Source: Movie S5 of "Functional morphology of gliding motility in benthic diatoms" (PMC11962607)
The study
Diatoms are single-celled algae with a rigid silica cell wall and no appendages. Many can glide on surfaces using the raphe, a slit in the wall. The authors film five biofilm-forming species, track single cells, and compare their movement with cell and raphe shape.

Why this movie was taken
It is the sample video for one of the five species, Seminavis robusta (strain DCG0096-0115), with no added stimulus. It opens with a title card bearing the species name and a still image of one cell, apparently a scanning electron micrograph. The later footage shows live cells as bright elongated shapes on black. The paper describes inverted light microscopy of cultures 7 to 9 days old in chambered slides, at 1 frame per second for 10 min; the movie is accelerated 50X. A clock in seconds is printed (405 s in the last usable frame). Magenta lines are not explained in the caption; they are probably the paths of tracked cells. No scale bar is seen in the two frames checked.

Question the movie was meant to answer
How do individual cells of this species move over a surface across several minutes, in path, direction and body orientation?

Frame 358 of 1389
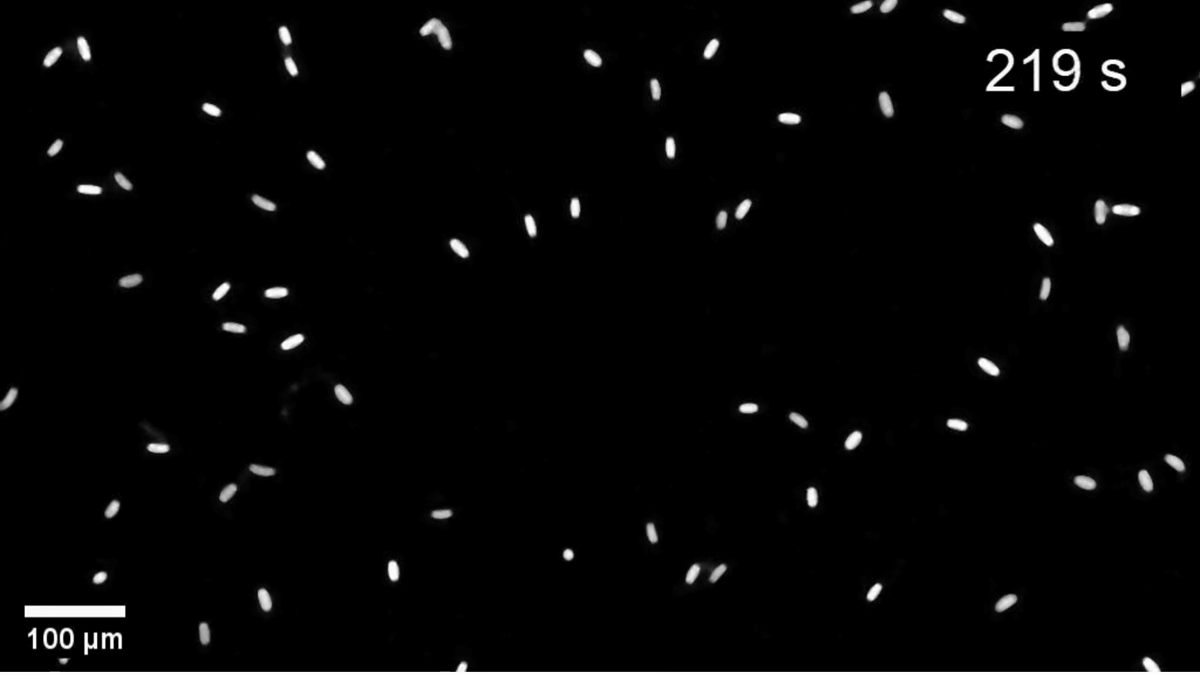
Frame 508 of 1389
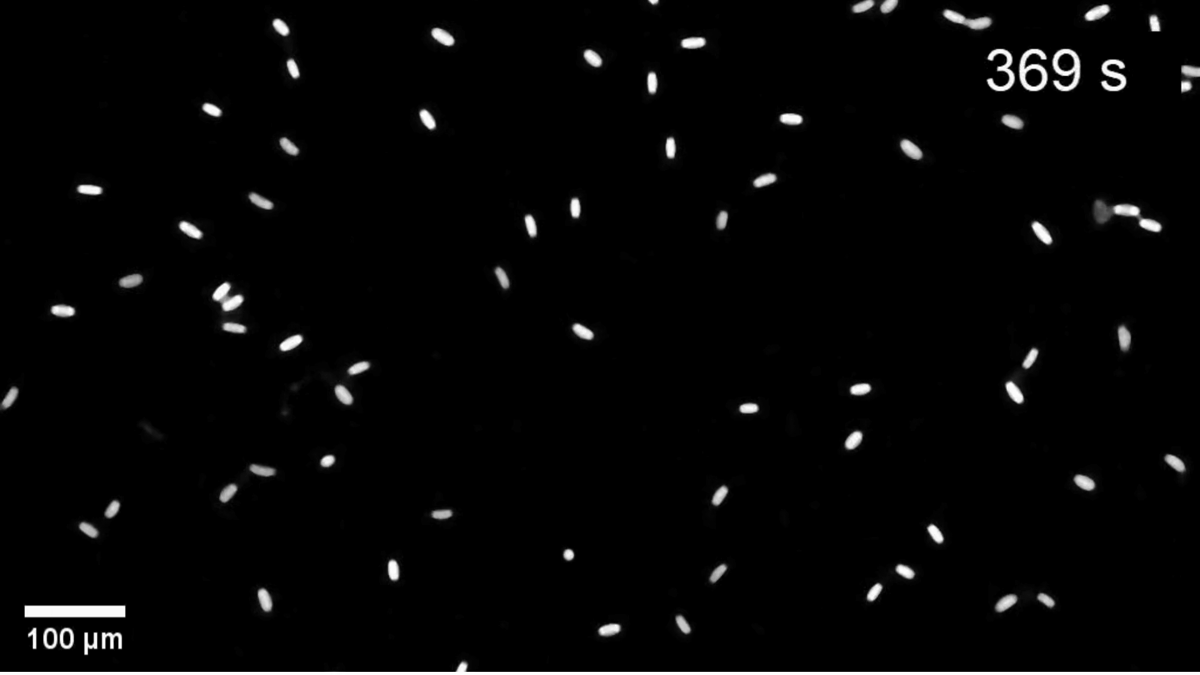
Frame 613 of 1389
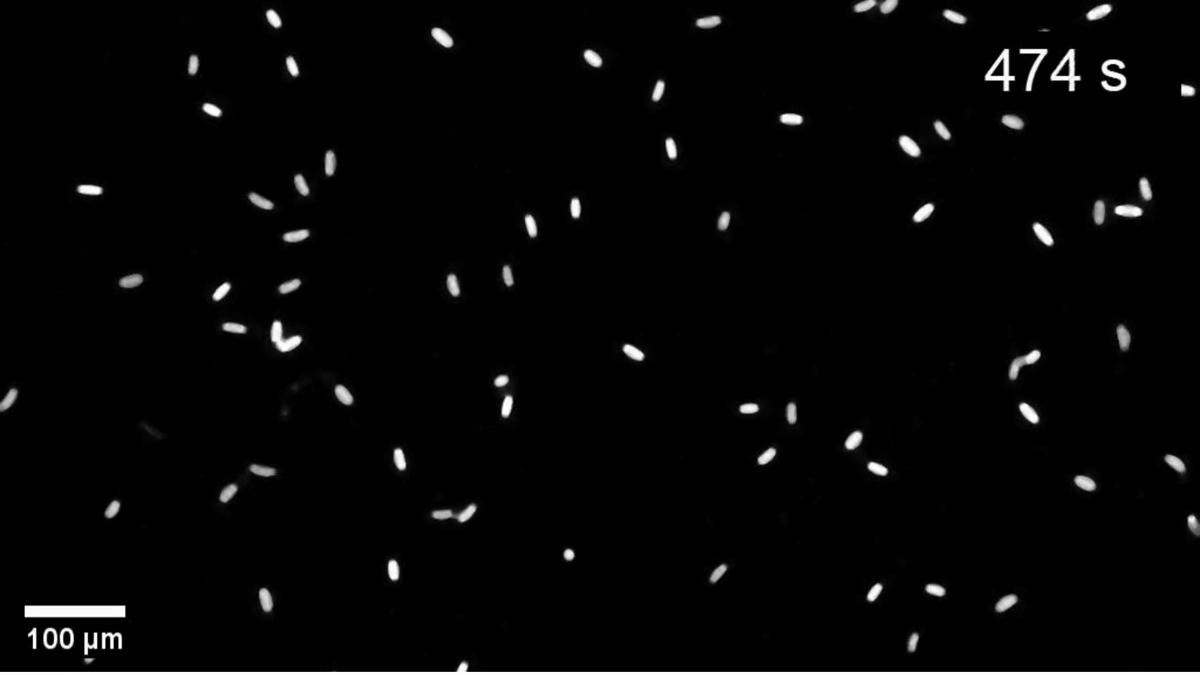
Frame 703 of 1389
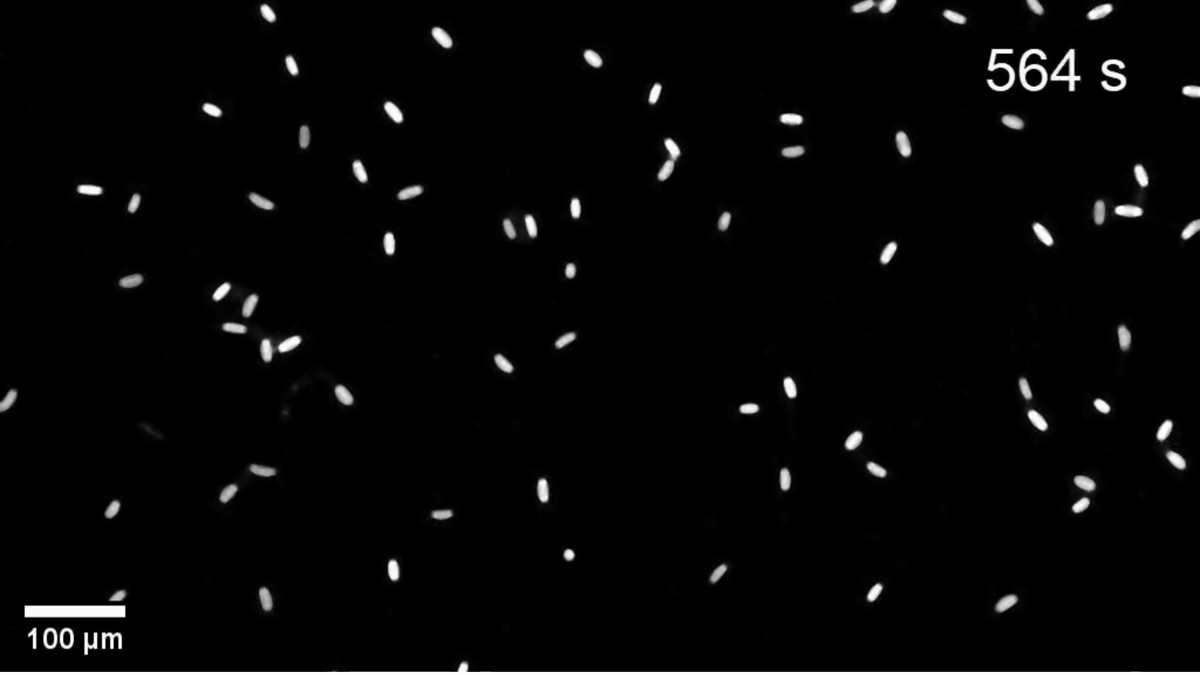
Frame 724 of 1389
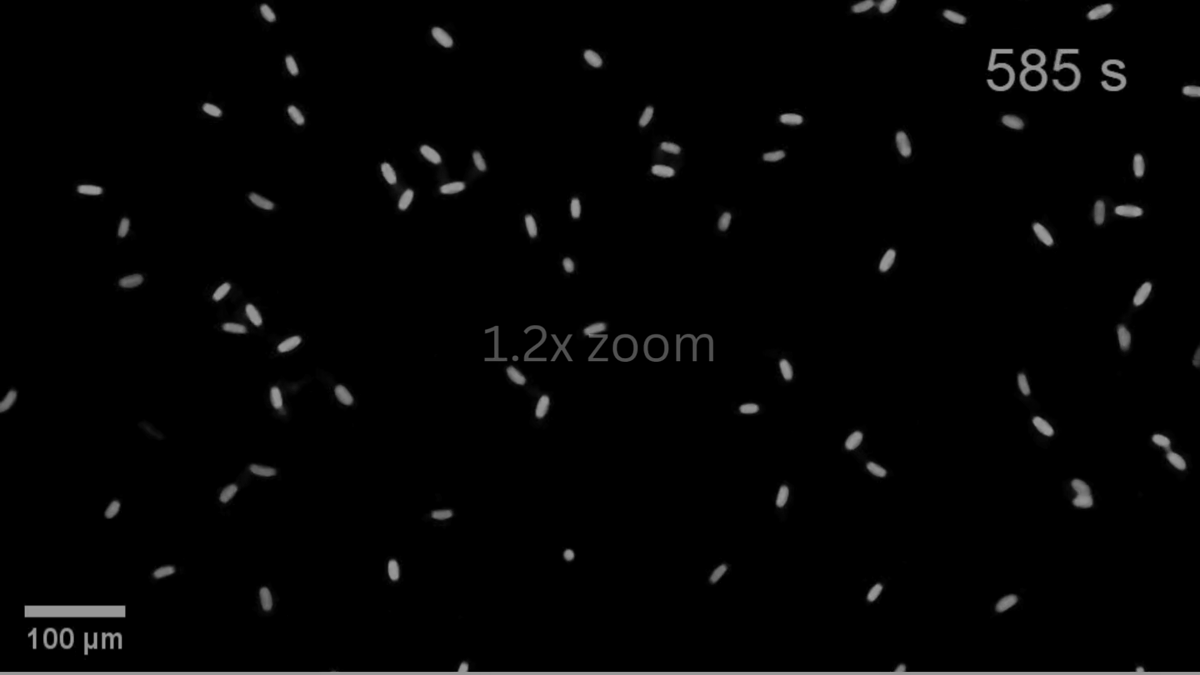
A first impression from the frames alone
Cells repeatedly become wide, dim and blurred at cell-cell contacts, then sharp again, as if one were levered or tipped off the surface and set back down. Seen: at several separate sites a normally compact cell becomes a broad, diffuse patch while neighbours in the same frame stay sharp. The T-shaped pair's upright member is diffuse at 369-408 s and sharp again in place by 441-474 s. The resting cell at the bottom of the zoomed field is sharp and unmoved by 222 s, after the blurred patch beside it at 201 s. Most clear cases lie at or next to a contact. The notes describe three cases; the later ones (441, 510, 543 s and 201 s in the second field) suggest a recurring behaviour. Inference: a glider may wedge under or climb over a neighbour, so that one rigid cell tilts while an adhesion holds it in place. This would make contact a three-dimensional event. Defocus or video blending of a fast-moving cell could look similar.

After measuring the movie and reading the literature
Dim blurs are two touching cells, not tipping
At all six places the first reader named, the wide grey patch is two gliding cells lying together rather than one cell being tipped, and the dimness probably comes from image clean-up, although that cause could not be tested on raw images.

Two things should be said first. The raw frames and the authors' filter settings are not available, so the cause of the dimming is inferred. And one test of my preferred cause failed: a mask-based filter prediction did not rank the blobs by brightness.

What is seen is simpler. When gliding Seminavis cells meet, a broad grey patch can appear and later resolve into crisp cells. The first reader took it for one rigid cell being levered off the glass. At six of six sites named, two cells are visible instead, although one site is cut by the frame border. At the T-shaped pair a visitor arrives from below, lies along the upright resident and leaves downward about a minute later. At centre right two cells overlap, dim and separate. In the zoomed field a glider passes the resting cell and exits. In an automated list, 11 of 15 wide, dimmed events have two separate components nearby just before or after, three have one enlarged component, and one is unresolved. Among 7,320 isolated detections the only wide one is itself a merged pair.

Why would two cells look dimmer than one? Low brightness is almost confined to places wider than a single cell, although many wide blobs stay bright. In two of four measured pairs the total signal drops below that of a typical single cell, and in a third it is about equal to one; in the fourth it does not. The published images are brightfield, dark cells on white, and the authors preprocessed the videos in Fiji without naming a filter in the passage I read. A size-limited filter could do this: a synthetic top-hat spares single and end-to-end cells and dims side-by-side pairs to about a third. A simulated rolling ball does not, the within-blob match is modest, and five of nine dim blobs have softer edges than single cells. I put two cells at about 95% and processing as the cause at about 80%.

One Pleurosigma pair dims in the same way when broadside, but is bright in one overlapped frame. The other species gave mixed results.

Lifting of a raphe branch while gliding is already described, as are broadside collisions with pushing and reversal. Figures 4-6 and the SI figure images were not opened.

Verdict: ordinary meetings of two cells, probably dimmed by processing. Nothing here supports contact-driven tipping, and nothing fully excludes slight lifting beneath the artefact.

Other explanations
1. One cell levered or tipped out of focus (first reader). About 5% as the main cause. FOR: it happens at contacts; 5 of 9 dim blobs measured have softer edges (4.1-4.9 px) than the single-cell 10-90% range (3.3-3.7), the other 4 do not; raphe-branch lifting is known in diatoms. AGAINST: two cells are present at 6 of 6 named sites.
2. Two cells, dim for an optical reason (both slightly raised, or refraction between close cells in brightfield). About 14%. FOR: softer edges in 5 of 9; failed between-blob prediction. AGAINST: signal in some blobs is below one cell; width dependence. Needs raw frames or z-stacks; untested.
3. Frame blending or fast motion. About 1%. AGAINST: the T-pair stays dim for most of about 66 s with little movement.
4. One cell climbing over another is compatible with Claim A. Some merged areas are 318-361 px, under two cells, so projected overlap is possible, but dimming also shrinks thresholded area, so this cannot be decided.

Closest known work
Nearest opened: PMC13056149 (relevant passages). Craspedostauros australis lifts one raphe branch off the substrate while steering, and the paper cites the same in other diatoms. Same: tilting is real in diatoms. Differs: no cell contact is needed, and it is not inferred from dim patches.
PMC10547550 (relevant passages): broadside collisions in a non-photosynthetic diatom cause reversal, pushing and deflection. Same: contacts between gliders. Differs: no tipping in the passages read.
PMC11962607 (source; opened in part): same movies; dim patches not mentioned in what I read.
PMC4726125, PMC6331598: search openings only, not opened; Seminavis mating and searching.
What is left as new: nothing biological. The one search for the imaging artefact gave nothing relevant.

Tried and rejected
Measurements against my reading:
- Mask-based between-blob prediction failed (rho -0.02 to 0.06 for radius 7-12 px, n=121); within-blob match only 0.34-0.45.
- Simulated rolling ball did not reproduce the dimming; only a top-hat did.
- Edges softer than single cells in 5 of 9 dim blobs.
- Many wide components stay bright, and the width trend is not smooth.
- '201 s' total signal not below one cell.
- One of 15 listed events has no partner evidence within the search window.
- Pleurosigma overlap bright in frame 616; mixed width results in Halamphora, Nitzschia and Cylindrotheca.
Rejected: frame blending, on duration; blur in lone cells, 1 wide in 7,320 and that one a pair. Seven isolated detections had p90 below 150: two are that pair, five are a compact object at (135,304) in frames 700-712 that I did not inspect. Steadily grey compact cells at (469,261) and (280,130) are not transient blurs.

